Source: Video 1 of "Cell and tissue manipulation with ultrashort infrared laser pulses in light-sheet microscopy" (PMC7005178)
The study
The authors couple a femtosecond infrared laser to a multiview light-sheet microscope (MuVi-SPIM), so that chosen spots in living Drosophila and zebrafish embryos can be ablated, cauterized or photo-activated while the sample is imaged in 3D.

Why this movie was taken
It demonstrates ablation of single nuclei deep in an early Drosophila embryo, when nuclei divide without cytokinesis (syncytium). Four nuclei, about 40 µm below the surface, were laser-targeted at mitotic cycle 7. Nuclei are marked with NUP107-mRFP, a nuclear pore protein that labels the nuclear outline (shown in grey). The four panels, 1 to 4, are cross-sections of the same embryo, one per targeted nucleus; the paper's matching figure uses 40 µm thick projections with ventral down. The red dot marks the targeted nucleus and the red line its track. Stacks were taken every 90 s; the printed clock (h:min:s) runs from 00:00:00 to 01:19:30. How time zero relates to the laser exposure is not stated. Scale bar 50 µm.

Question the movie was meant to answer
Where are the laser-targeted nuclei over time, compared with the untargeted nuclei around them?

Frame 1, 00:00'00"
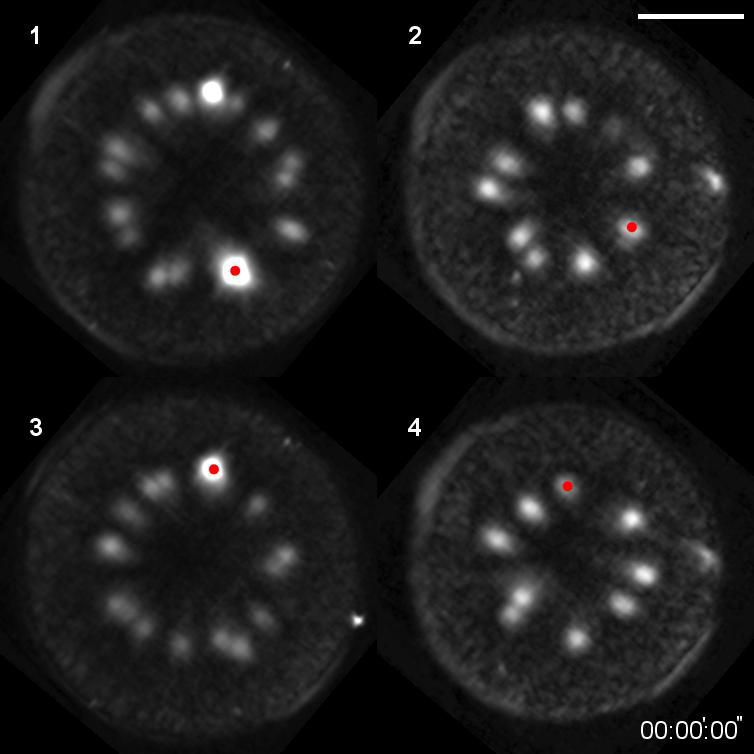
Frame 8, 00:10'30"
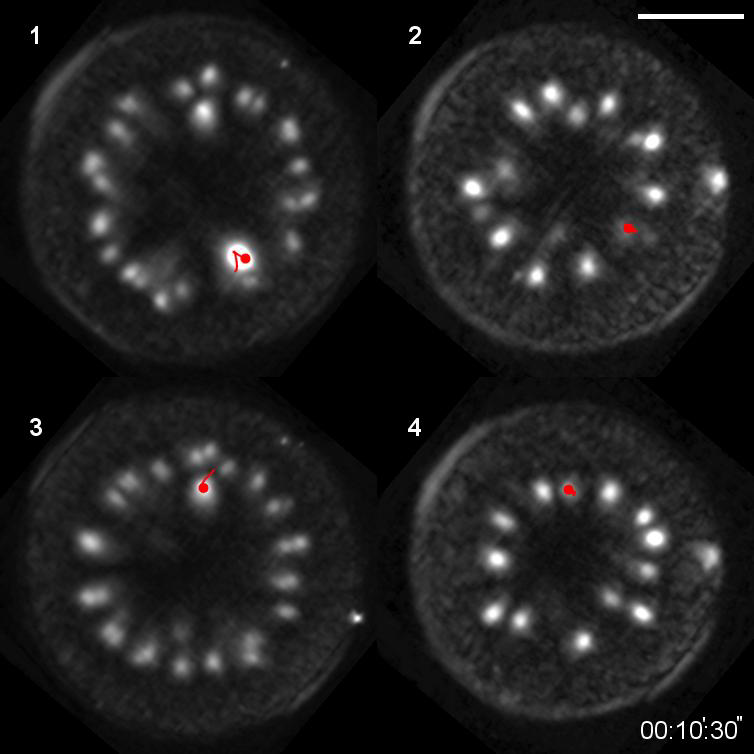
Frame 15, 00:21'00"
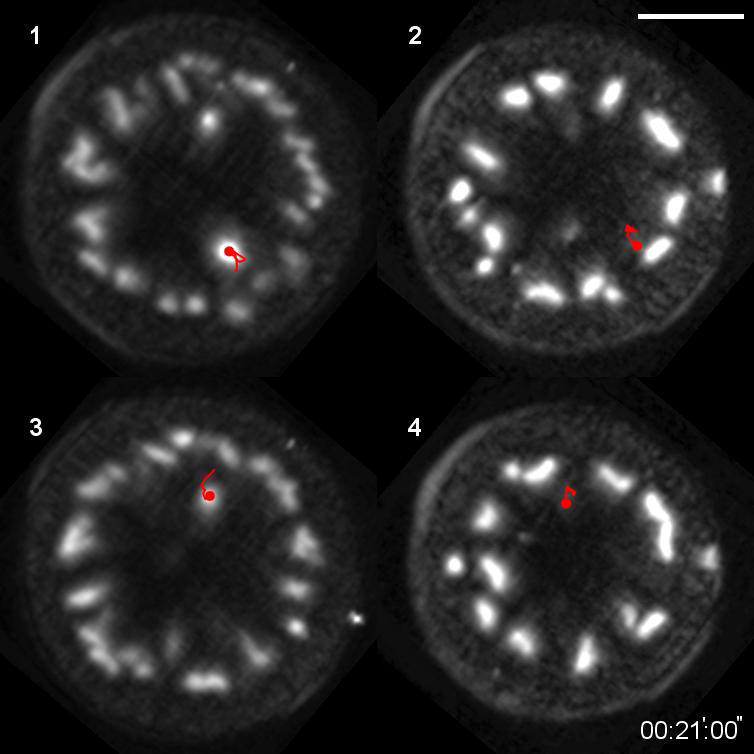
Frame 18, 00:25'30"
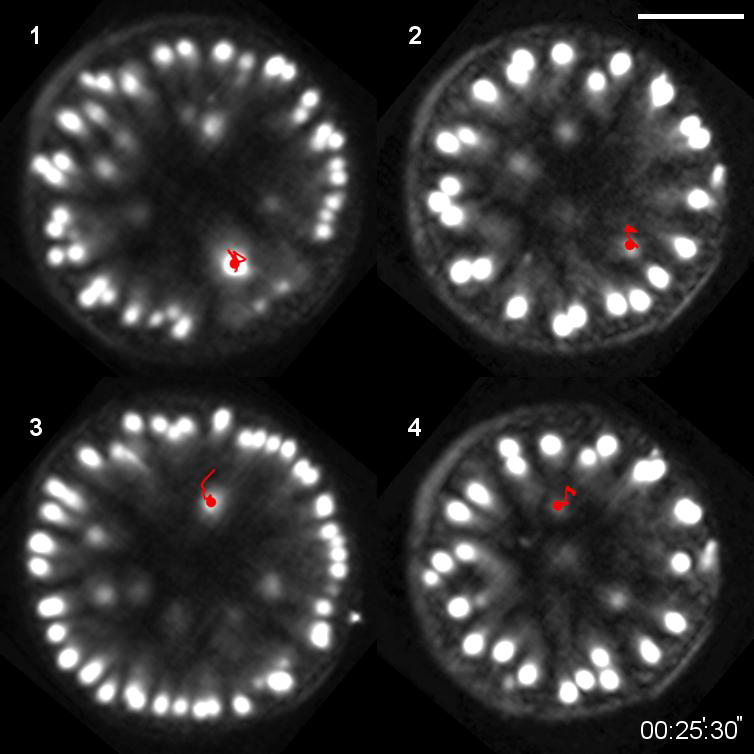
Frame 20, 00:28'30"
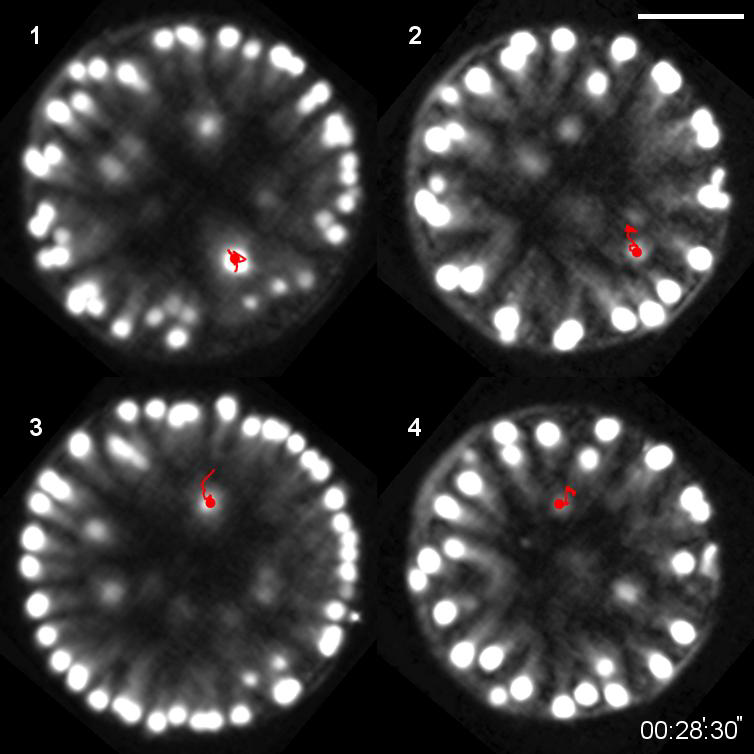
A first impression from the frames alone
The ring tightening before the first mitosis is strong in two sections and nearly absent in the other two, suggesting axial recoil of the nuclear cloud. Seen: by eye, nuclei in panels 2 and 4 move inward by up to roughly 7-9 µm between 0' and 6', and one neighbour of target 4 dims and disappears from its section. Untargeted nuclei in panels 1 and 3 hardly change radius. The sections regain nuclei and radius by 10'30". A comparable tightening is not evident in panel 4 before the second mitosis (19'30"-21'00"). Inference: if panels 2 and 4 lie nearer a pole, a shell of nuclei sliding briefly toward mid-embryo would shrink and thin the ring there without radial contraction. Known: cytoplasmic flows spread nuclei axially in preceding cycles. A response to the laser is an alternative.

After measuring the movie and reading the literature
Fly nuclei briefly dip inward before cycle-7 mitosis
A few minutes before they divide, most nuclei followed deep in one fly embryo move a few micrometres inward in all four sections shown, not just in two, and the movie does not show that they slide back toward the middle of the egg.

Before migrating to the surface, Drosophila nuclei form a hollow shell that flows stretch along the egg in cycles 4-6. The first reader saw that shell tighten in sections 2 and 4 before the first filmed mitosis, hardly in 1 and 3, and proposed a recoil toward mid-embryo.

What the movie cannot settle comes first. There is no unexposed embryo, no 3D track and no view of cortex or yolk, so neither the driver nor a laser effect can be decided, and all numbers come from one embryo.

The tightening is real. Between 1'30" and 6', 23 of 29 tracked nuclei move inward by more than 1 µm and one moves out. Over 0'-6' the means are 4.7±1.2 µm in section 2 and 5.2±2.1 µm in section 4; a radius computed without tracking agrees, and outline and debris are nearly still.

The contrast between sections was overstated. From 1'30", section 3 tightens by 3.7±0.9 µm and section 1 by 1.9±0.9 µm, with the same time course, and the difference between the pairs is borderline (p=0.049 or 0.12 by starting frame). In the next cycle a dip of about 1 µm appears at 13'30"-16'30", clear in sections 1 and 4 only; 14 of 28 nuclei share it.

The direction along the egg is unresolved. Sections 2 and 4 share nuclei, and in Fig. 2a target 4 is nearer the pole. Four of four nuclei matched in both sections shift from 2 to 4, and three leave 4 without entering 2, which points poleward. But reading brightness at all tracked positions gives 6 poleward, 3 the other way and 3 unchanged (p=0.51), and sections 1 and 3 show no shift. One nucleus fades from section 2 with no match in 4. The evidence gives the recoil no support and leans, weakly, to the opposite direction.

The simplest account is a late, weak pulse of the known cortex-driven flow, which then relaxes (inferred). The nearest paper opened, PMC10645513, places such flows in cycles 4-6 and says movements are much smaller from cycle 7. What is left as new is the size and timing of one cycle-7 dip, and the primary papers, which I could not read, may already contain it.

The source paper does not report it: Fig. 2b samples depth every 13.5 min and Fig. 2c jumps across the event; Fig. 1 and Supplementary Figure 1 are instrumental. The deciding test is 3D tracking of these stacks beside an unexposed embryo from cycle 6 to 8.

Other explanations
1. Recoil of the nuclear cloud toward mid-embryo (first reader). For: nuclei leave section 4 and numbers recover; one nucleus of section 2 fades with no match in 4; 3 of 12 nuclei shift away from section 4. Against: more shift the other way (6 of 12), the clearest transfers run 2→4, sections 2/4 are not clearly nearer a pole than 1/3, and section 3 tightens too. About 0.12.

2. Inward movement driven locally (asters, actin), not by bulk flow, brightness changes being partial-volume or mitotic. For: all four sections share it; the all-nuclei axial test is null. Against: nuclei on one side of a ring stay put while the other side moves, and nuclei clearly enter and leave sections. About 0.2.

3. Laser response. For: strongest in the first minutes; cycle-8 repeat is weak (2 of 4 sections); no unexposed embryo. Against: panels 1 and 3, with the brightest targets, respond no more than 2 and 4. About 0.13; cannot be excluded.

4. Drift, re-slicing or segmentation. Against: stable outline and debris over frames 1-5, same result with and without tracking. About 0.05.

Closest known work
Nearest opened: PMC10645513 (passages), a model of cortical-contraction flows carrying Drosophila nuclei poleward in cycles 4-6, built on Deneke et al. 2019, with fore-aft asymmetry; it says flows and nuclear movements become 'significantly smaller' from cycle 7 onward. Same: cell-cycle flow moving nuclei. Differs: the passages read do not describe a cycle-7 inward dip and return. Left as new: only the size and timing of that dip in one laser-treated embryo.

PMC9259616 (opened, passages): cricket study; summarises Drosophila 'pulsed cytoplasmic flows coupled to synchronous divisions', axial expansion in cycles 4-6, later movements in cycles 7-9. No measurement of this event.

Primary works cited there (Deneke 2019; Royou 2002; von Dassow & Schubiger 1994; Baker 1993) were not found in the open collection and not read; they may already show it. Two guessed ids were closed.

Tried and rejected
A low-threshold detector picked up yolk speckle in panels 2/4 and made mean radii noisy; replaced by tracks and a no-tracking radius. Joint detection of panels 2 and 4 swapped two neighbouring nuclei. Per-panel matching then gave 4 of 4 poleward, but it sets undetected nuclei to zero; reading brightness at every position, stable to ±3 px alignment shifts, gave 6 versus 3 of 12, not significant, so I dropped the claim that poleward motion is shown. That test is itself diluted by bleed from neighbours (the -114° pair lies next to a separate nucleus). Cycle-8 axial null (6 versus 4 of 19) is weak evidence because brightness is near display saturation. Outline medians for panel 3 after frame 8 jumped to the nuclear ring and were discarded. The bright spot of target 3 inside panel 1 was excluded.

